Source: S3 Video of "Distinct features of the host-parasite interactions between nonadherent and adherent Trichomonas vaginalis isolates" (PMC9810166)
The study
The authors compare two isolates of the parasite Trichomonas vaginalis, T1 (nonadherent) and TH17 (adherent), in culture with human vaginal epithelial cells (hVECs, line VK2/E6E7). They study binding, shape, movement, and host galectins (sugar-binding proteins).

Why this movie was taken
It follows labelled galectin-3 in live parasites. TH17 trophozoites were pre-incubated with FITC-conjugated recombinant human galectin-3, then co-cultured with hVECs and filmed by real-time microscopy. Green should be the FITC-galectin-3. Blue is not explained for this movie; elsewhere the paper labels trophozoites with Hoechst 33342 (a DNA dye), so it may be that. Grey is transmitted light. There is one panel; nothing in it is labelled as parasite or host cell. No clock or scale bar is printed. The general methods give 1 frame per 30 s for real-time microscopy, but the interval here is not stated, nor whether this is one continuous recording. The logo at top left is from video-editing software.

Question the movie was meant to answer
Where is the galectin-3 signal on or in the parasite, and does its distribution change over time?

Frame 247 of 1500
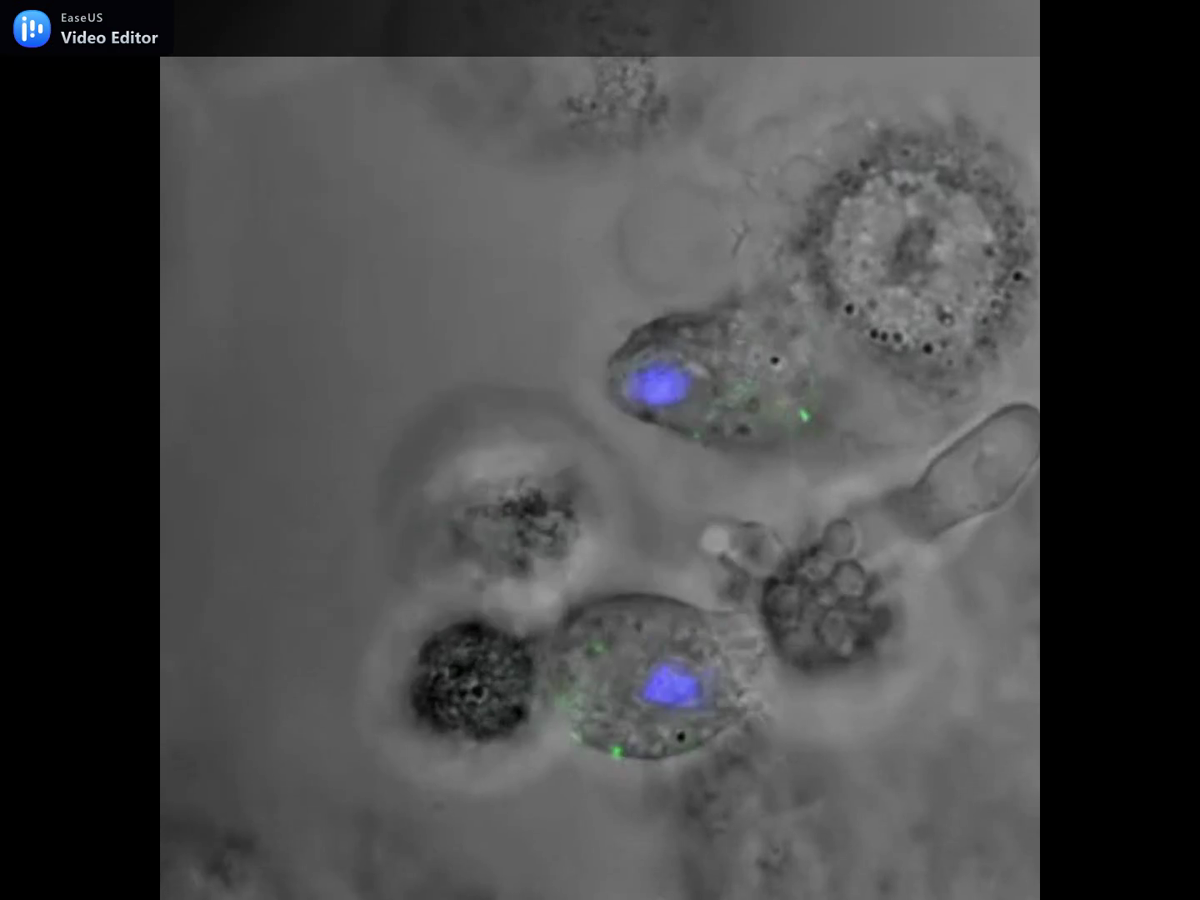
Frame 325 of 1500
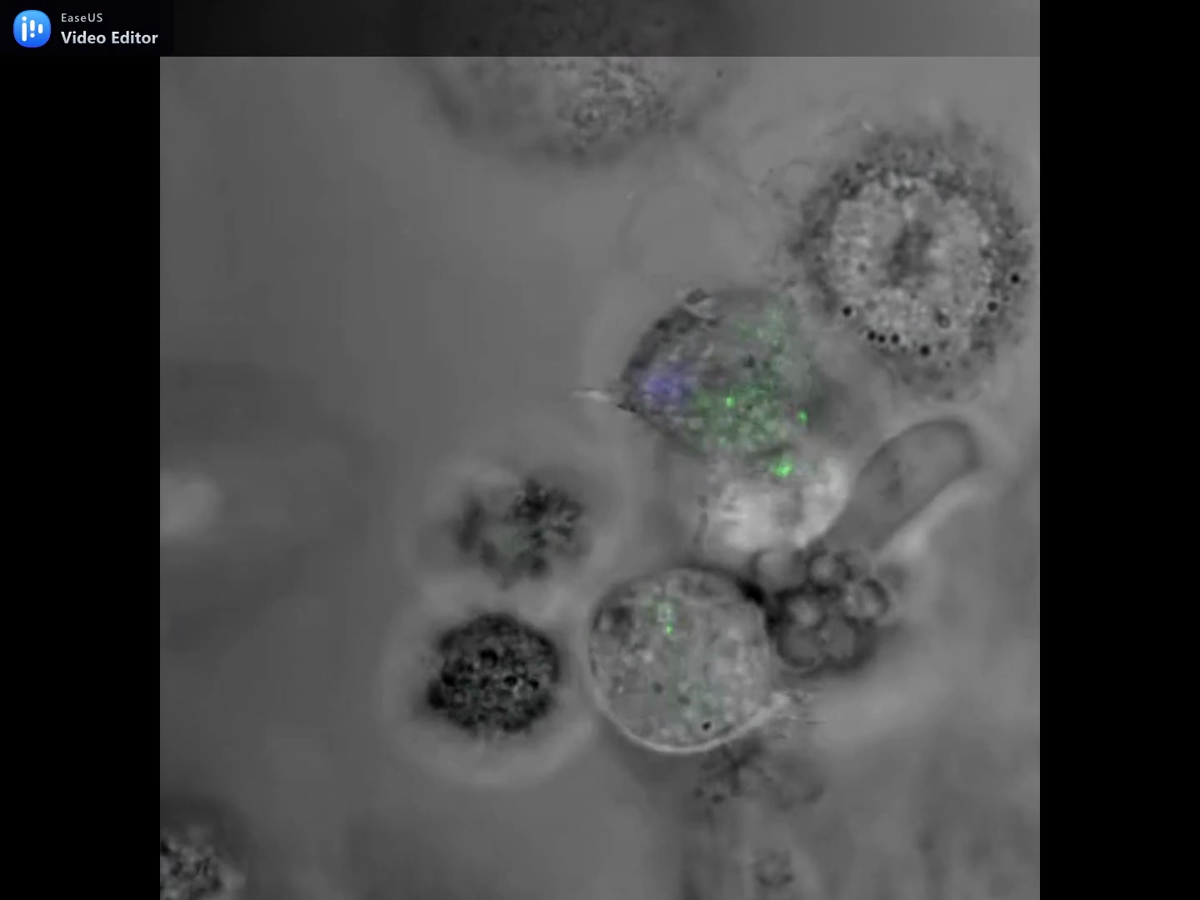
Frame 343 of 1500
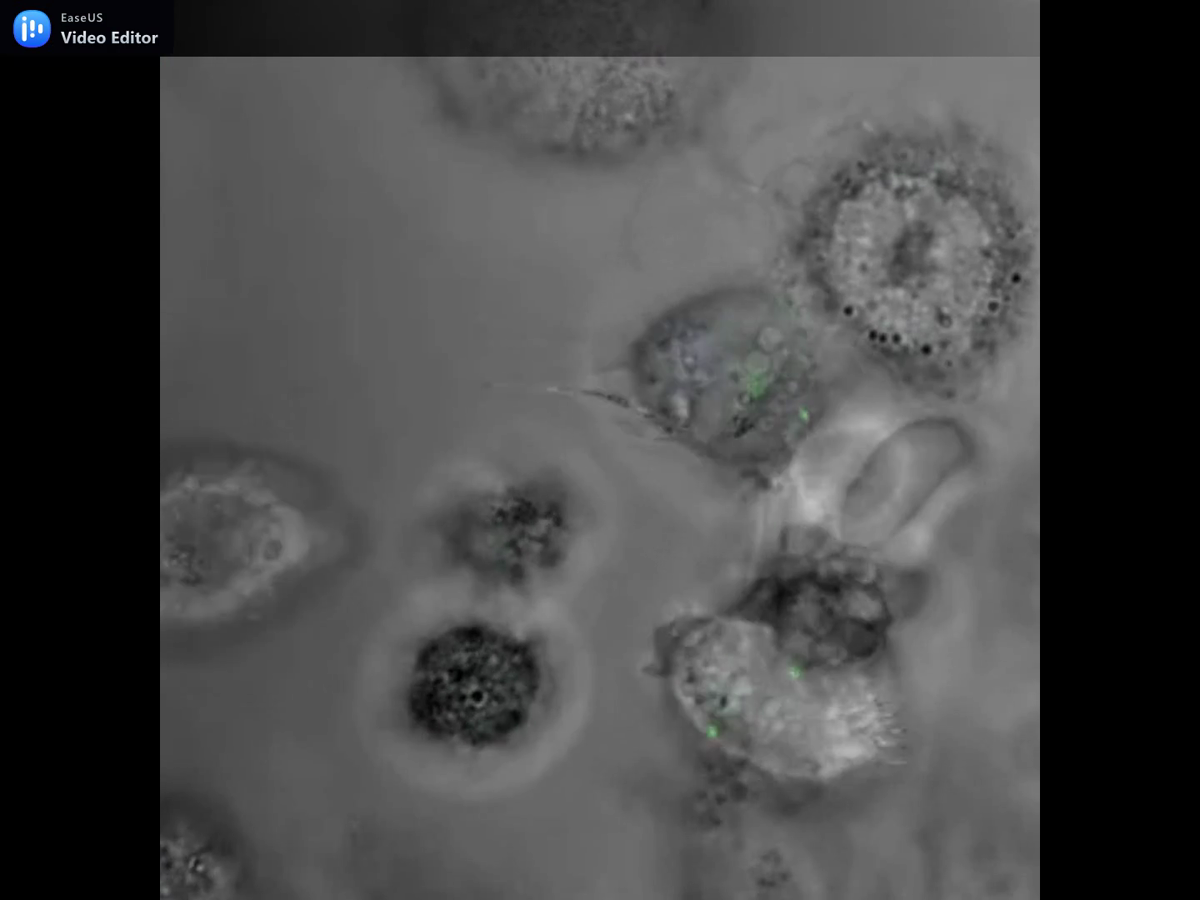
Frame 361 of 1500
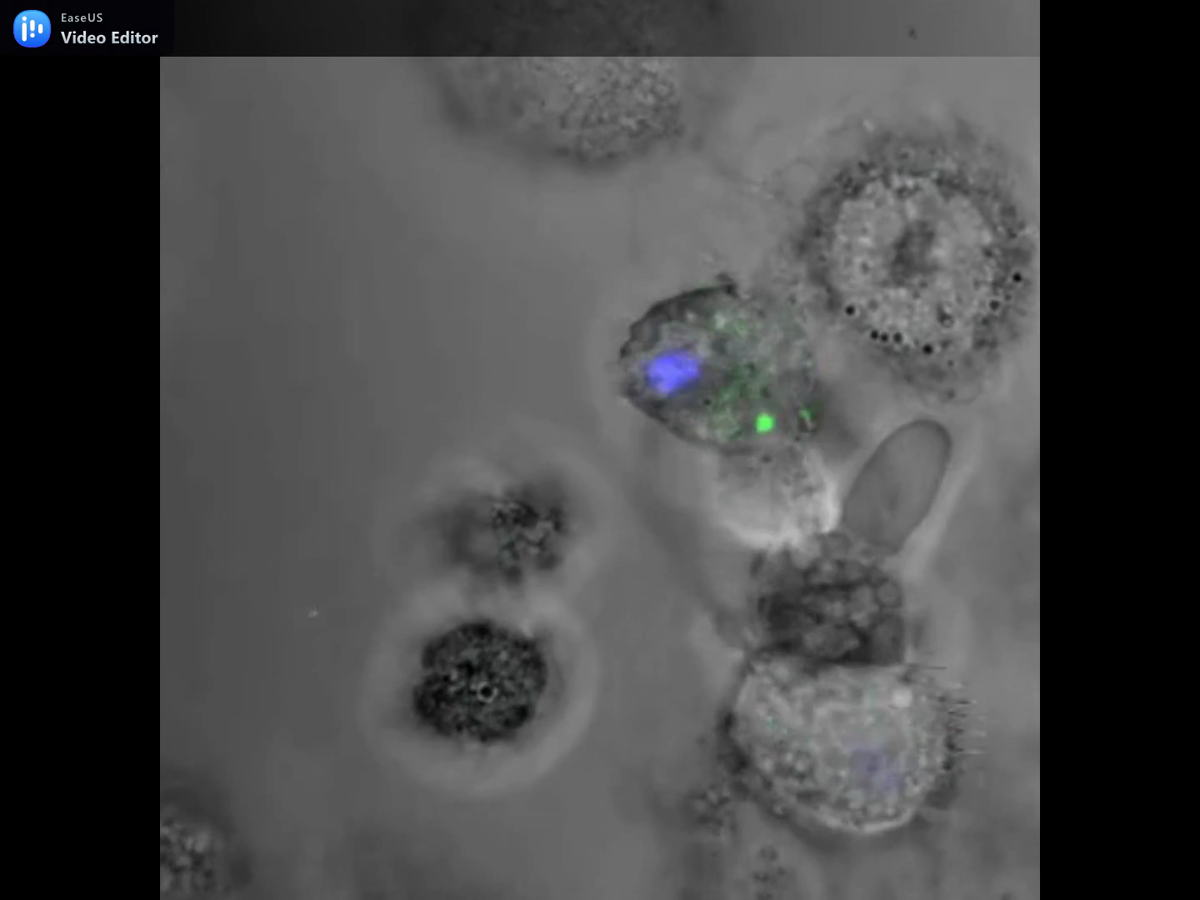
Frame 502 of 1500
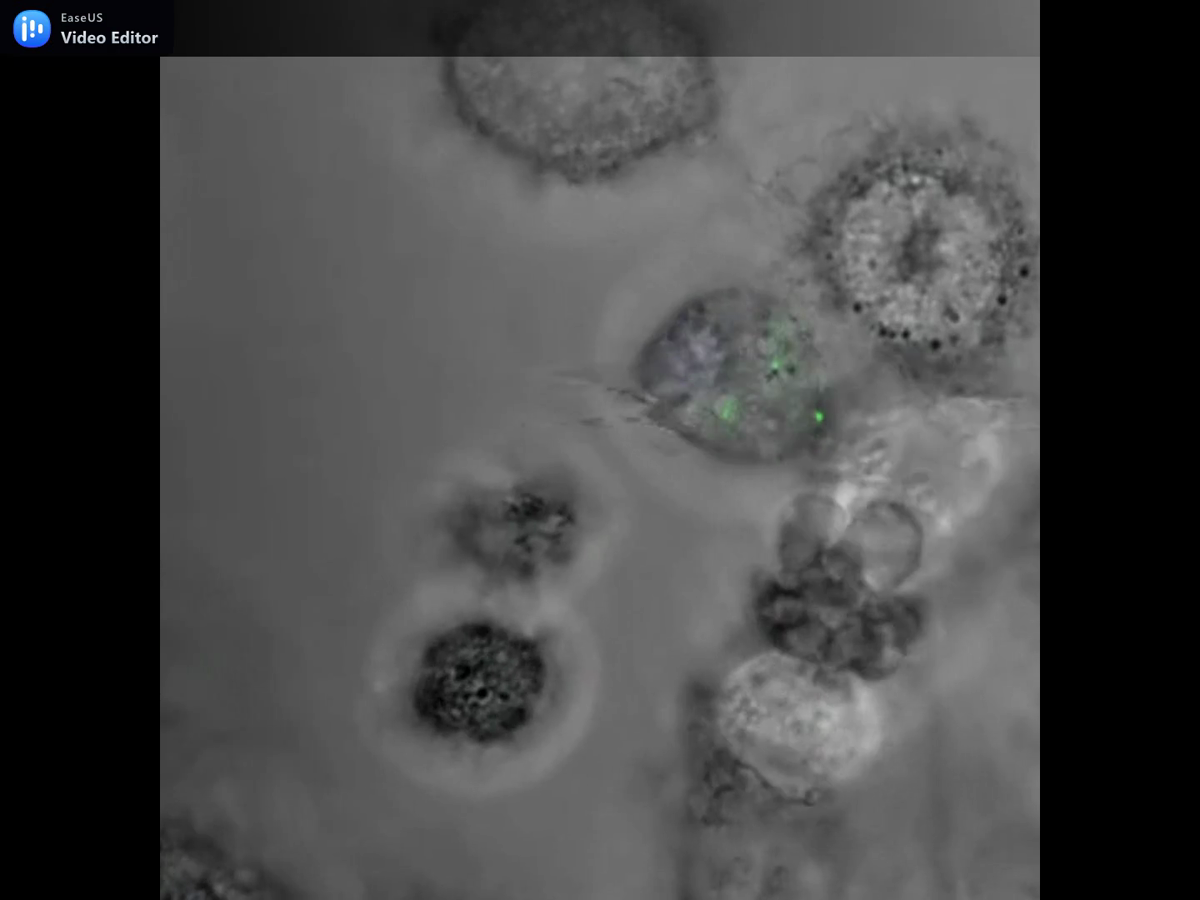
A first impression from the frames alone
Stationary galectin-3 spot outlasts the parasite's interior galectin-3 and is left outside when its margin retracts. Seen: one compact spot stays nearly fixed from about 247 to 899 while the cell body rocks, reshapes and turns and interior foci come and go. By 994 the margin has pulled back and the spot lies outside it. It is still faintly present at 1498, when interior signal is almost gone. Inference: this is a separate pool deposited on the substrate or on neighbouring material, perhaps at the point where the parasite is held. A left-behind adhesion footprint would be a different role from the mobile puncta. Stuck debris is the plain alternative.

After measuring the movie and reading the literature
Long-lived galectin-3 spot at one parasite's edge
In one parasite a single dot of labelled human galectin-3 stays at the rear edge, touching neighbouring cell material, long after the dots inside have faded, but the movie does not show that it was deposited or left behind.

What cannot be settled comes first. No membrane marker, z-stack, lactose wash or live inert-protein control exists, and this is one dot in one of at least two labelled parasites. The movie therefore cannot say what carries it.

Trichomonas vaginalis takes up human galectin-3, and the authors use this movie to show it inside vesicles. The first reader noticed a dot that behaves differently and suggested a footprint, deposited and left outside as the parasite withdrew.

The dot is real and unusually persistent. Among 1211 linked green tracks its own is the longest, 251 sampled frames, and the next-longest other track lasts 14, although foci in moving cells are harder to link. It outlives the interior signal: between frames 801 and 1100 that falls from about 9200 to 477 and 169 units, while the dot goes from 43 to 18 and back to 29. A field-wide drop near frame 910 contributes.

Is it stationary? My first drift test was wrong, because its patches included a black border that never moves. Repeated inside the image, with an injected shift recovered exactly, the whole scene jitters and the dot jitters with it (correlation with the epithelial cell 0.89). Relative to that cell it wobbles about one pixel but creeps about 27 pixels over frames 250-1330. So 'nearly fixed' is fair in the short term and untrue over the whole record. After correction its motion correlates only weakly with the adjacent margin (0.26) and not with the far margin (0.03), which goes against my first view that the parasite carries it.

Was it left behind? Not at frame 994. From 540 to 1340 it lies within about 3 pixels of the margin in the middle half of measurements; below it, a pale body wedges in. A 13-pixel gap appears only in the last 60 frames, when the dot is a faint tint.

The dot lies opposite the nucleus, and S6 shows that pole anchored to a host cell by the axostyle. A posterior surface cluster at the contact is my leading inference at 40%, with debris at 30%, a deposit on neighbouring cell material at 20% and a footprint on glass at 10%. A faint rod nearby is not proven to be the axostyle.

The paper treats surface binding, uptake and anchoring as separate events, also in its model, and does not mention this dot in the passages read. The closest other work I opened reports loss of a surface lectin upon adhesion. What remains is a modest single-cell lead.

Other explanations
1. Trapped fluorescent aggregate or debris, about 30%. For: single compact dot, sudden appearance at 223-226, refractile particle nearby at 688-757. Against: nothing decisive.
2. Deposit on host-cell or pale-body material, about 20%. For: shares hVEC jitter (r=0.89) with 1.2 px residual and does not follow the rocking left margin once corrected; sits on the pale body's rim from about 900. Against: jitter is field-wide (left margin vs hVEC r=0.87), so it does not single out the hVEC; 27 px creep relative to it; pale bodies passing at 300-650 did not carry it off.
3. Footprint on glass (first reader), about 10%. For: small wobble, possible late gap at 1440-1500. Against: steady creep relative to the hVEC, no clear gap at 994. Dark clumps disagree with one another, so no firm substrate reference exists.
4. Image artefact: rejected for 226-1150; not excluded for the late tint on a bright border.
5. Focus or bleaching explains the loss of interior signal: partly. Spot and interior drop together near 910; the spot recovers from 18 to 29 and the interior does not. Different depth or degradation could do that.

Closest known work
Nearest: PMC9810166 (opened): surface galectin-3 puncta, then lysosomal uptake, and separately axostyle anchoring. What is left as new: one focus at the posterior contact edge outlasting the internal signal, in one cell.
PMC4529277 (opened): lectins bind unevenly to the Trichomonas surface; most cyanovirin-N is lost on adhesion. Differs: fixed cells, other lectin, no persistent focus in passages read.
PMC4705417 (opened): galectin-1 and -3 bind parasite lipophosphoglycan; returned passages give no live localisation.
PMC10270686 (opened): cytonemes and vesicles; no galectin in returned passages.
PMC10747464 (opened): parasite contacts; galectin only cited.
Seven searches, openings only: no galectin footprint or persistent contact focus in Trichomonas.

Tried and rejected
My earlier claim that the spot moves with the parasite margin and not with the field: withdrawn. The drift test behind it locked onto the black border; corrected motion leaves a slow creep and only weak margin correlation. 'Cell widens and carries the spot' (kymograph): withdrawn, as field drift was not removed. Coarse margin finding in a check had outliers (-14 to +61 px) and r=-0.05 with the spot; the restricted search of a check replaces it, but it looks only within 20 px of the spot and so favours closeness. Nucleus-spot correlations: inconsistent signs. Rod as proven axostyle: rejected. Frame 994 as clear separation: rejected. Dark clumps as substrate reference: rejected, they move independently. Duplicate-frame check: 0.2% near-identical neighbours.

